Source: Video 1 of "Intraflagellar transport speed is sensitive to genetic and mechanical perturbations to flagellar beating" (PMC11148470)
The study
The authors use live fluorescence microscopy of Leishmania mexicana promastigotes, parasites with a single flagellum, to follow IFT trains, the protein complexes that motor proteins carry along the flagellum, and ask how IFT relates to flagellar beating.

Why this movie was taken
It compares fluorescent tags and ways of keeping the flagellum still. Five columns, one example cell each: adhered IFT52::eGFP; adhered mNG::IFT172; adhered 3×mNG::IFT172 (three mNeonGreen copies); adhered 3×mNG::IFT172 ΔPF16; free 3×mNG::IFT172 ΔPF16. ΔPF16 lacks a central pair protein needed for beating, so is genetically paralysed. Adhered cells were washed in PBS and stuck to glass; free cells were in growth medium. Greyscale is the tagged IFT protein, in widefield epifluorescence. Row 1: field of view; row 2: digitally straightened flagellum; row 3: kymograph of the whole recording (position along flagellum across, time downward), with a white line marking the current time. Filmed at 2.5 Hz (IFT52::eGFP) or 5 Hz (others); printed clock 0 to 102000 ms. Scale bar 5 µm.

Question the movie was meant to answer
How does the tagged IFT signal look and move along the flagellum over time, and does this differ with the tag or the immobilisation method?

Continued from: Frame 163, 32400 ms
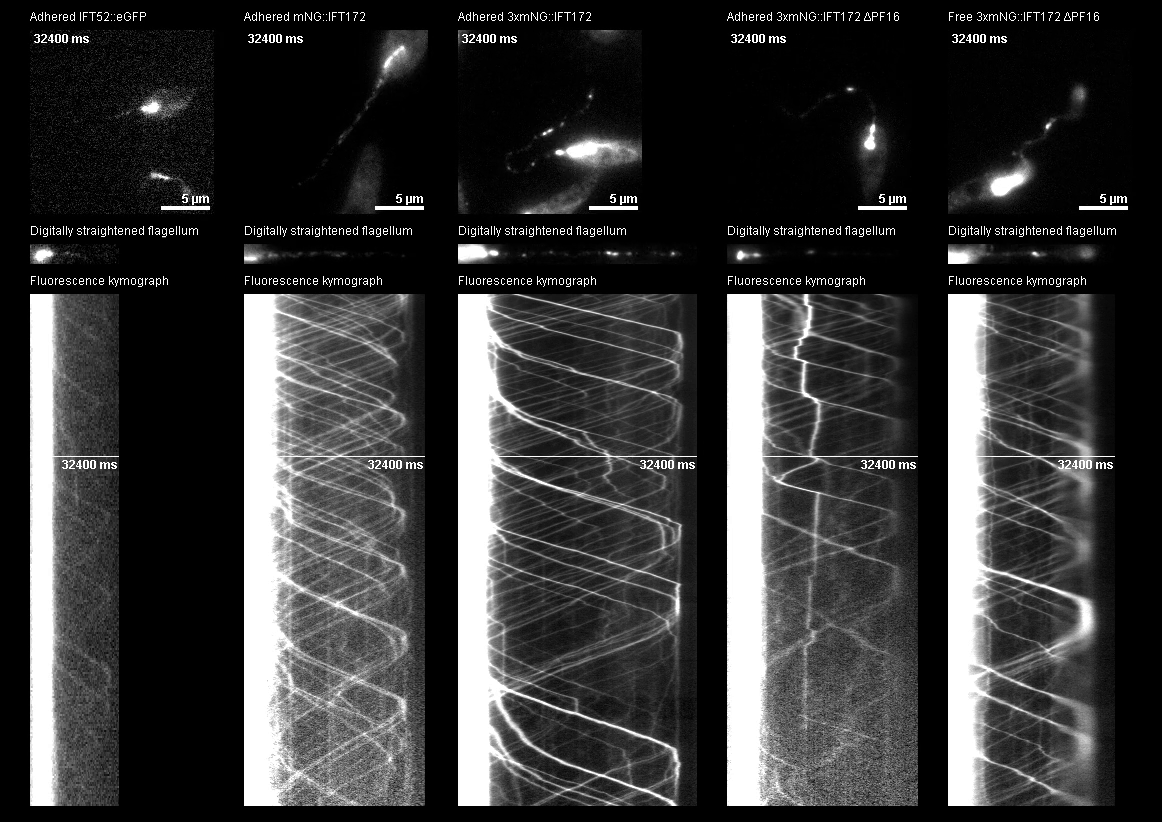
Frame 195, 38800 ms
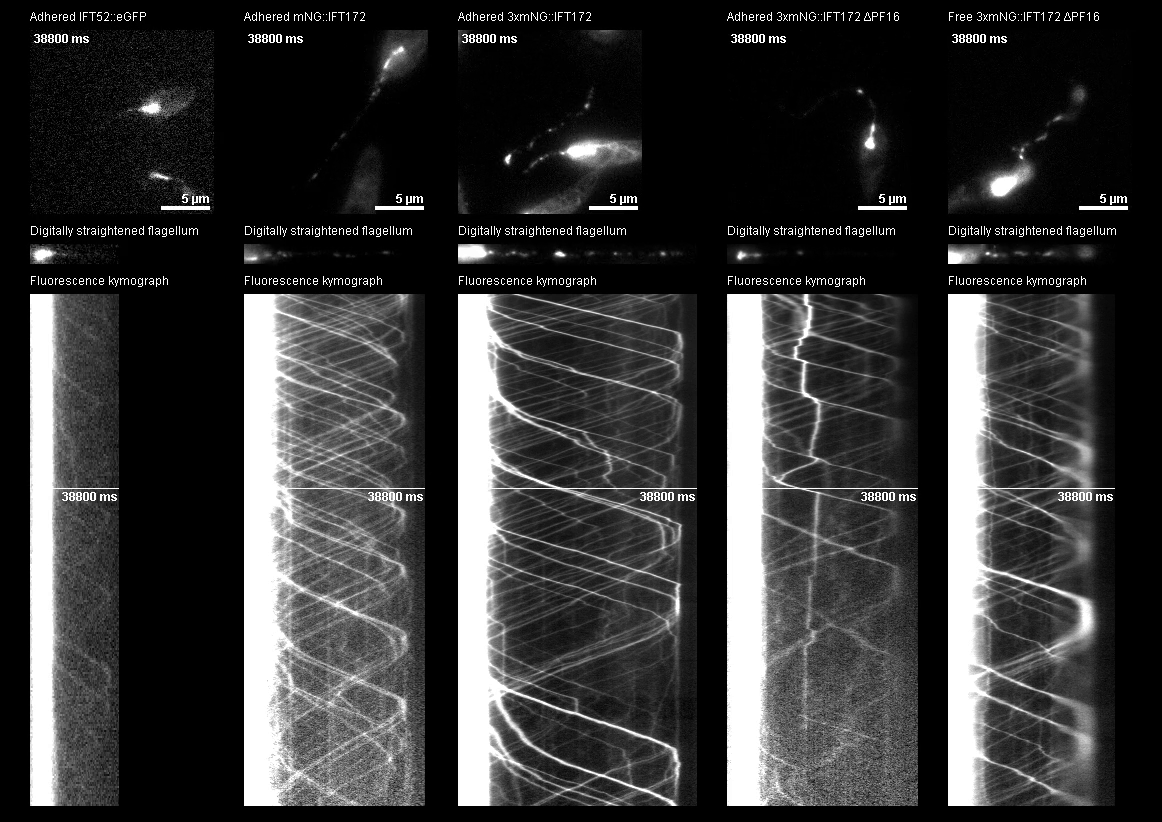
The long-stalled IFT train in adhered ΔPF16 finally lets go, and motors carry it most of the way to the base. A follower meets it at about 32.5 s and shifts it tipward, then the two part: the follower runs on to the tip, while the bright punctum turns baseward and covers about 3.8 µm by 37 s (up to 1.5 µm/s). This sustained run suggests that dynein-2 has won and the local tether has loosened, perhaps through the encounter, though timing alone cannot prove that. It does not reach the basal pool. A new outgoing train leaves the base at about 36 s and meets it 1.5-2 µm out, near 37 s. The two become one spot, which heads tipward at about 2 µm/s, so kinesin probably carries the returning material out again.

In adhered 3×mNG::IFT172, the dropped part of the earlier train stays 12 µm out until about 35 s, slips about 0.5 µm baseward, then creeps tipward again at 0.3-0.5 µm/s, so it is impeded rather than fixed. A new large train creeps from the base until about 34 s, advances at 1-1.3 µm/s, and speeds up to about 1.7 µm/s as it reaches the bend, repeating the slow proximal start of the earlier oversized cargo. In free ΔPF16, another train reaches the tip near 37 s and new ones enter, so cycling continues.

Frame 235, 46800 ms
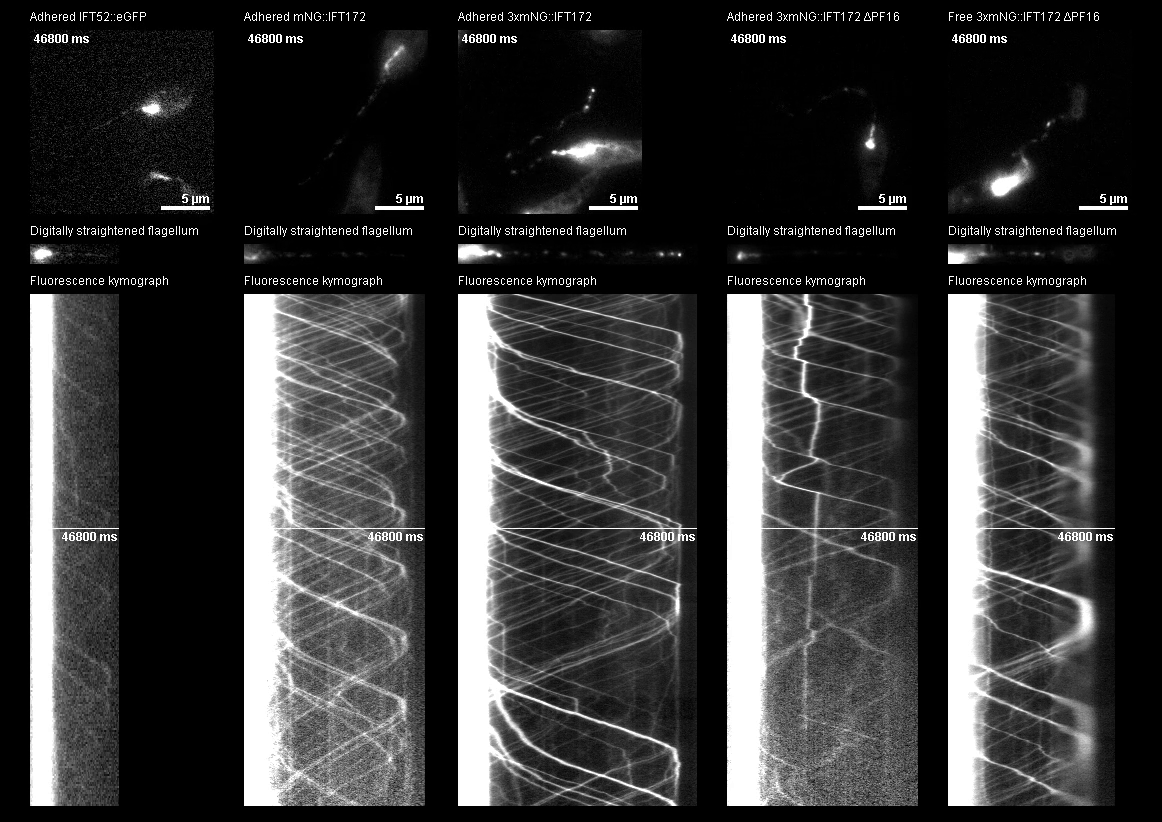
The large IFT load in the adhered 3×mNG::IFT172 flagellum also proves to be composite. After it rounds the bend, the elongated signal separates into at least two, probably three, bright puncta 1-2 µm apart. The leader runs at 1.6-1.9 µm/s and the rear at about 1.5 µm/s. By 46.8 s the leader is at the tip and others are stopping just short of it. This again favours trains released almost together, although one train breaking up would look similar. More IFT172 is already emerging from the base.

In adhered ΔPF16, the spot formed when the outgoing train met the returning one divides at about 39.7 s, 5.5 µm from the base. One part runs on to the tip at 2 µm/s, arriving near 43.5 s, and the other is left behind and stays there. This is the place where the train was last held before its baseward run, so the likeliest reading is that kinesin carried the same material out and lost it at the same snag. Recurrence points to a lasting local defect in the axoneme or its membrane, with passage still open, although train material that readily sticks is also possible.

In free ΔPF16, tip signal falls by more than half between about 38 and 44 s as returning tracks leave, and rises again slightly as two overlapping trains reach the distal end, another round of turnover.

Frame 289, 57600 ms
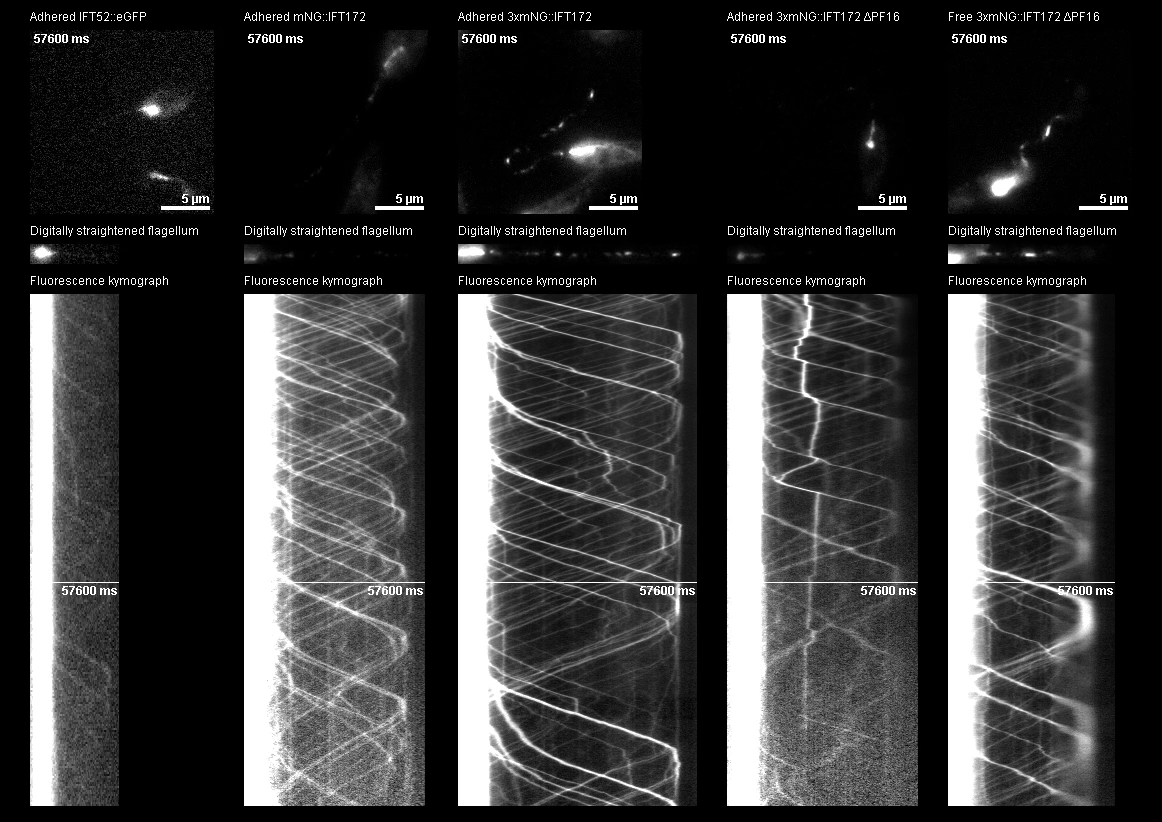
The free ΔPF16 flagellum dispatches its largest IFT load so far. IFT172 separates from the basal pool at about 54-55 s, and by 57.6 s the bright, elongated train is in mid-flagellum, moving at roughly 1.6 µm/s without an obvious slow proximal start. A large load therefore need not crawl at entry, and neither adhesion nor PF16 is needed to assemble one. The diffuse tip signal fades before it arrives while a returning track leaves, so IFT172 return explains at least part of the loss.

In adhered 3×mNG::IFT172, trains dwell at the tip until about 50 s and 1.7 µm short of it until about 51 s, then dim as returning tracks start from both places. Several later departures run in parallel at 1.5-1.7 µm/s, and the first is within about 0.5 µm of the tip by 57.6 s.

In adhered ΔPF16, the held signal stays about 5 µm out while a train passes it at about 48 s and reaches the tip near 54.5 s. It does not move with this train, but slips about 0.6 µm baseward near 56 s. The block again spares other traffic. The whole flagellum is dimming against rising noise, probably through photobleaching, so fainter trains need not mean less IFT.

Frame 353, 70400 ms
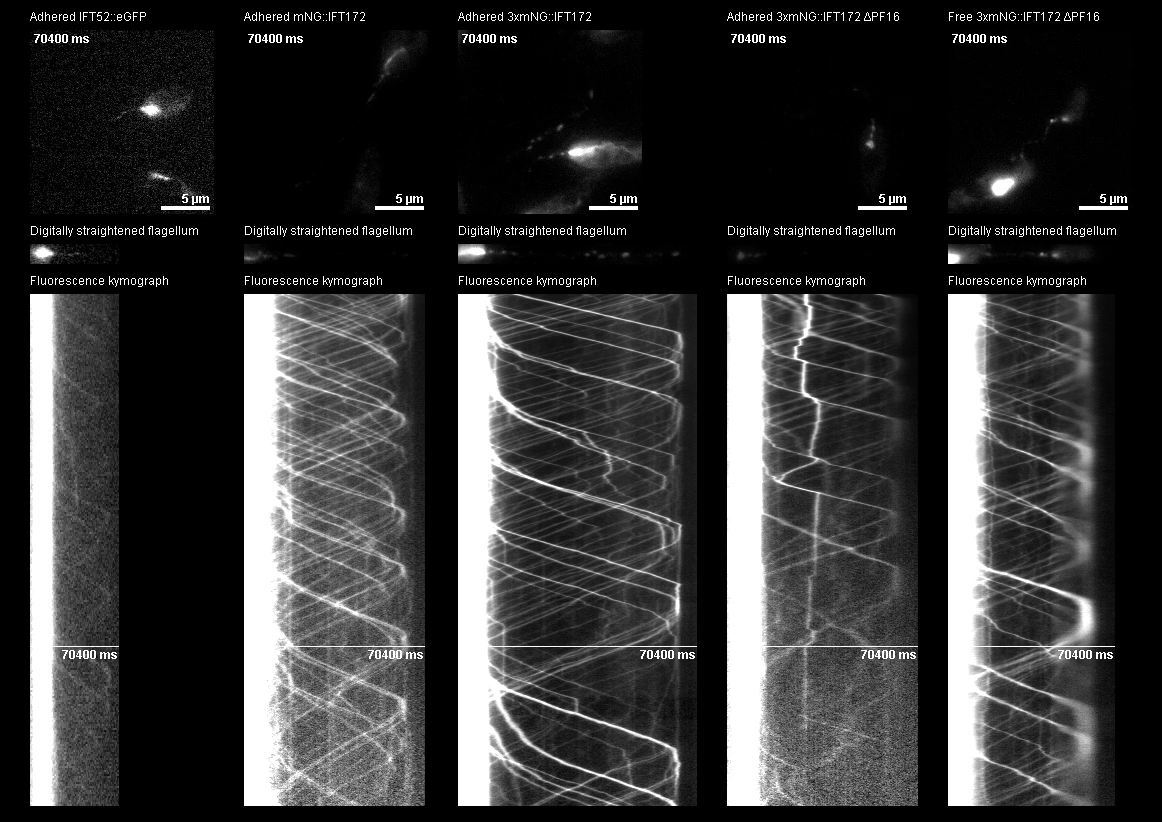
IFT in the free ΔPF16 flagellum now completes its turnaround. Kinesin delivers the large load at about 61 s, and IFT172 stays concentrated at the tip for roughly 7 s before dimming at 68-70 s as paler tracks head baseward. Rise on arrival and loss with return favour real turnover over defocus, and show that tip processing needs neither adhesion nor PF16. A smaller train leaving at about 64 s crawls at 0.6 µm/s until 67 s and then speeds up, so the slow proximal start is not peculiar to the adhered cell.

In adhered 3×mNG::IFT172, the bright tip signal fades after about 64-65 s. By 70.4 s, several weak, spaced puncta are running back at roughly 1.4 µm/s, the clearest sign yet that tip material returns as multiple smaller trains, probably on dynein-2. Few bright trains leave the base meanwhile, so injection is irregular.

In adhered ΔPF16, an outgoing and a returning train cross near the held signal at about 66 s. As the returning train arrives at about 67 s, the held signal steps 0.6 µm tipward, then slips about 0.8 µm baseward by 70 s while the returning track continues to the base. Such small moves in both directions are again consistent with a loose tether.

In mNG::IFT172, a bright train reaches the tip near 68 s at about 1.2 µm/s. Faint IFT52 enters the proximal flagellum, but is barely above noise.

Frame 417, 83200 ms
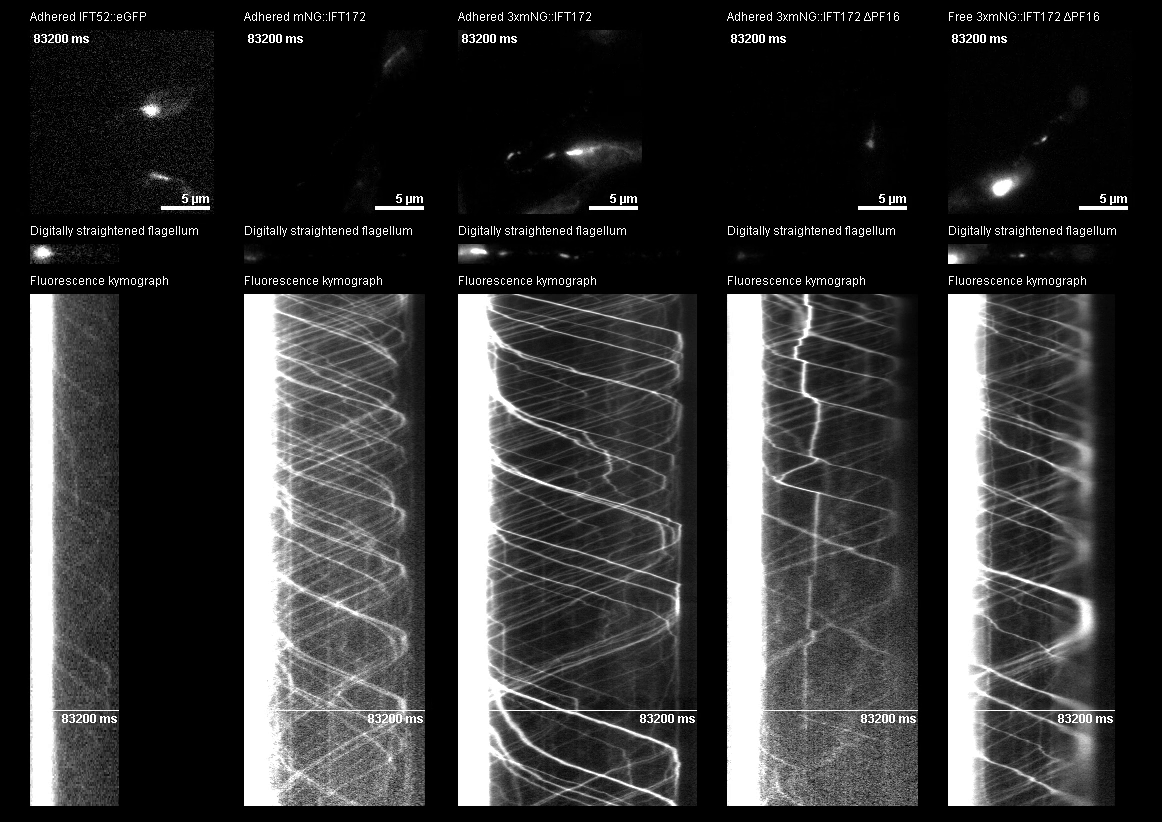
Injection of bright trains restarts in the adhered 3×mNG::IFT172 flagellum while the last wave of returning trains gets home. Those small trains reach the base at about 77-79 s, and IFT172 is already elongating out of the basal pool from about 76.5 s. By 83.2 s one bright train is roughly 8 µm out while a second lags about 1.5 µm from the base, another slow proximal start. The bulge begins before most of the returning wave arrives, so the new load was probably drawn largely from the basal pool; reused IFT172 could join later trains. Ahead of them, a weaker train halts about 9 µm out from roughly 80.8 s, within 1 µm of the earlier faltering site, hinting at a recurrent snag just past the bend.

Free ΔPF16 follows the same sequence: tip material returns, and trains leave at about 74.5 and 80 s. The first nears the tip at about 1.2 µm/s, and the second is in mid-flagellum. A smaller train slows to about half that speed for 2-3 s where it meets the returning wave near 71 s, so brief slowing also occurs without adhesion.

In adhered ΔPF16, the bleached signal still marks the stall site. IFT52::eGFP yields its clearest outward track, at about 0.7 µm/s from 70 to 76 s, ending in a brief distal dwell.

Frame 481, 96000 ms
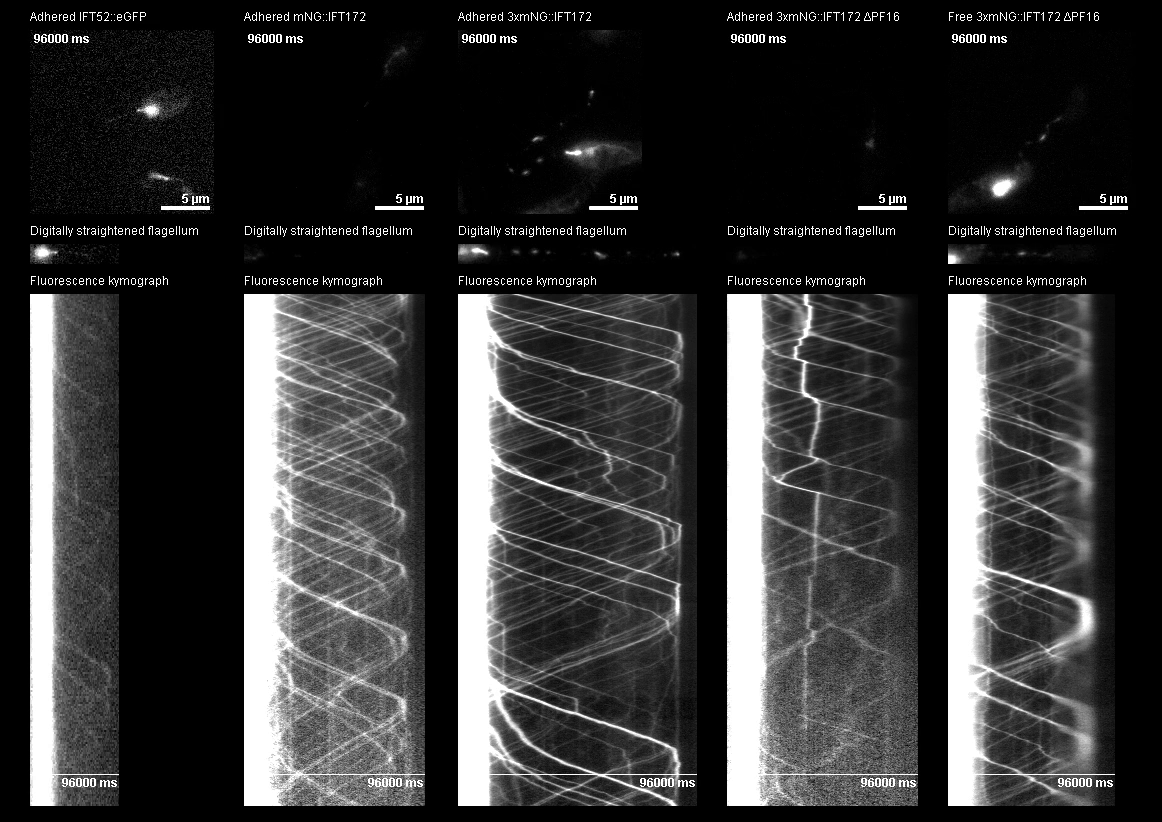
Kinesin delivers the leading large train of the adhered 3×mNG::IFT172 flagellum to the tip at about 91 s, averaging roughly 1.5 µm/s, and a punctum is still held there at 96 s, another dwell of several seconds. The train behind it crawls through the proximal 4 µm at 0.2-0.4 µm/s until about 90 s, then accelerates to 1.4 µm/s and is roughly 11 µm out by 96 s. Several weaker trains are strung out nearer the base. The two large trains left close together yet ran differently, so the slow start is probably local to the entry zone or to each train's motor engagement. The halted train's separate track ends near 84 s as the leader arrives, so it may have been swept along or masked.

In free ΔPF16, tip IFT172 rises after both trains arrive, then dims as returning tracks leave and a fresh train departs at about 93 s, repeating the turnover.

In adhered ΔPF16, a faint track runs tipward from just below the stall site at about 84.5 s, and the held signal disappears some 2 s later. Since the signal outlasts that train's departure, the train probably passed it rather than being its release. The held material may have let go afterwards, or bleached below detection.

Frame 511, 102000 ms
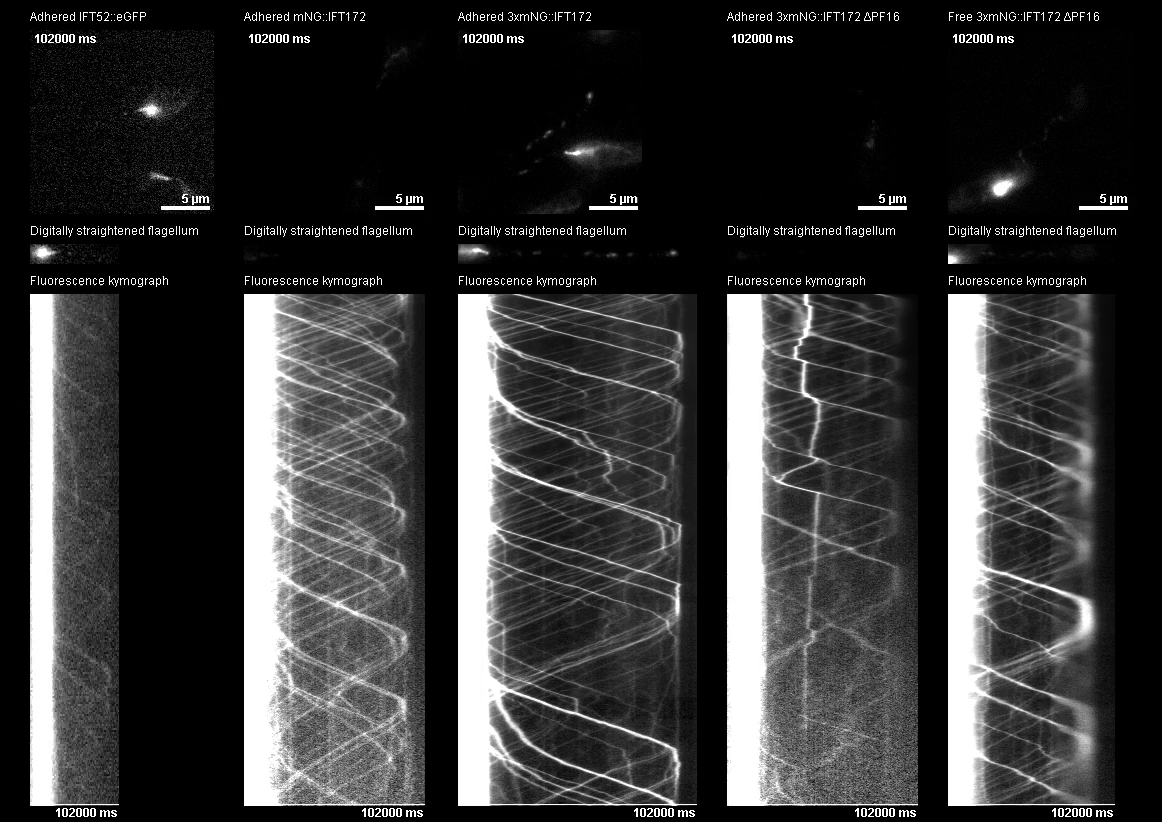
Kinesin brings the slow-starting second large train of the adhered 3×mNG::IFT172 flagellum to the tip region, as the first delivery is processed there. The train covers about 7.5 µm at 1.2-1.5 µm/s and is at or just short of the tip by 102 s. Its slow phase therefore stayed proximal, which weakens the idea of a train with lastingly poor motor engagement. The earlier tip punctum dims by 97-99 s, a dwell of about 7 s, as returning tracks leave the tip. Several weaker puncta follow tipward.

In free ΔPF16, a train crosses the mid-flagellum at 1.1 µm/s and fades into the diffuse tip, consistent with another delivery, though defocus hides its end.

Overall, IFT52::eGFP is barely trackable, whereas both IFT172 tags show two-way traffic with tip turnaround. Trains have also slowed: cruising speed falls from 2.2 to about 1.4 µm/s in adhered 3×mNG::IFT172, from 1.4-1.7 to 0.9 in mNG::IFT172 and from 1.7 to 1.1 in free ΔPF16. As free cells in medium slow too, PBS or adhesion alone is unlikely; light damage, temperature or declining energy are guesses. Three mNeonGreen copies stay clear longest, except in the bleached adhered ΔPF16 cell. Conspicuous long stalls appeared only in adhered cells, perhaps from snags caused by adhesion, but one cell per condition cannot establish that.

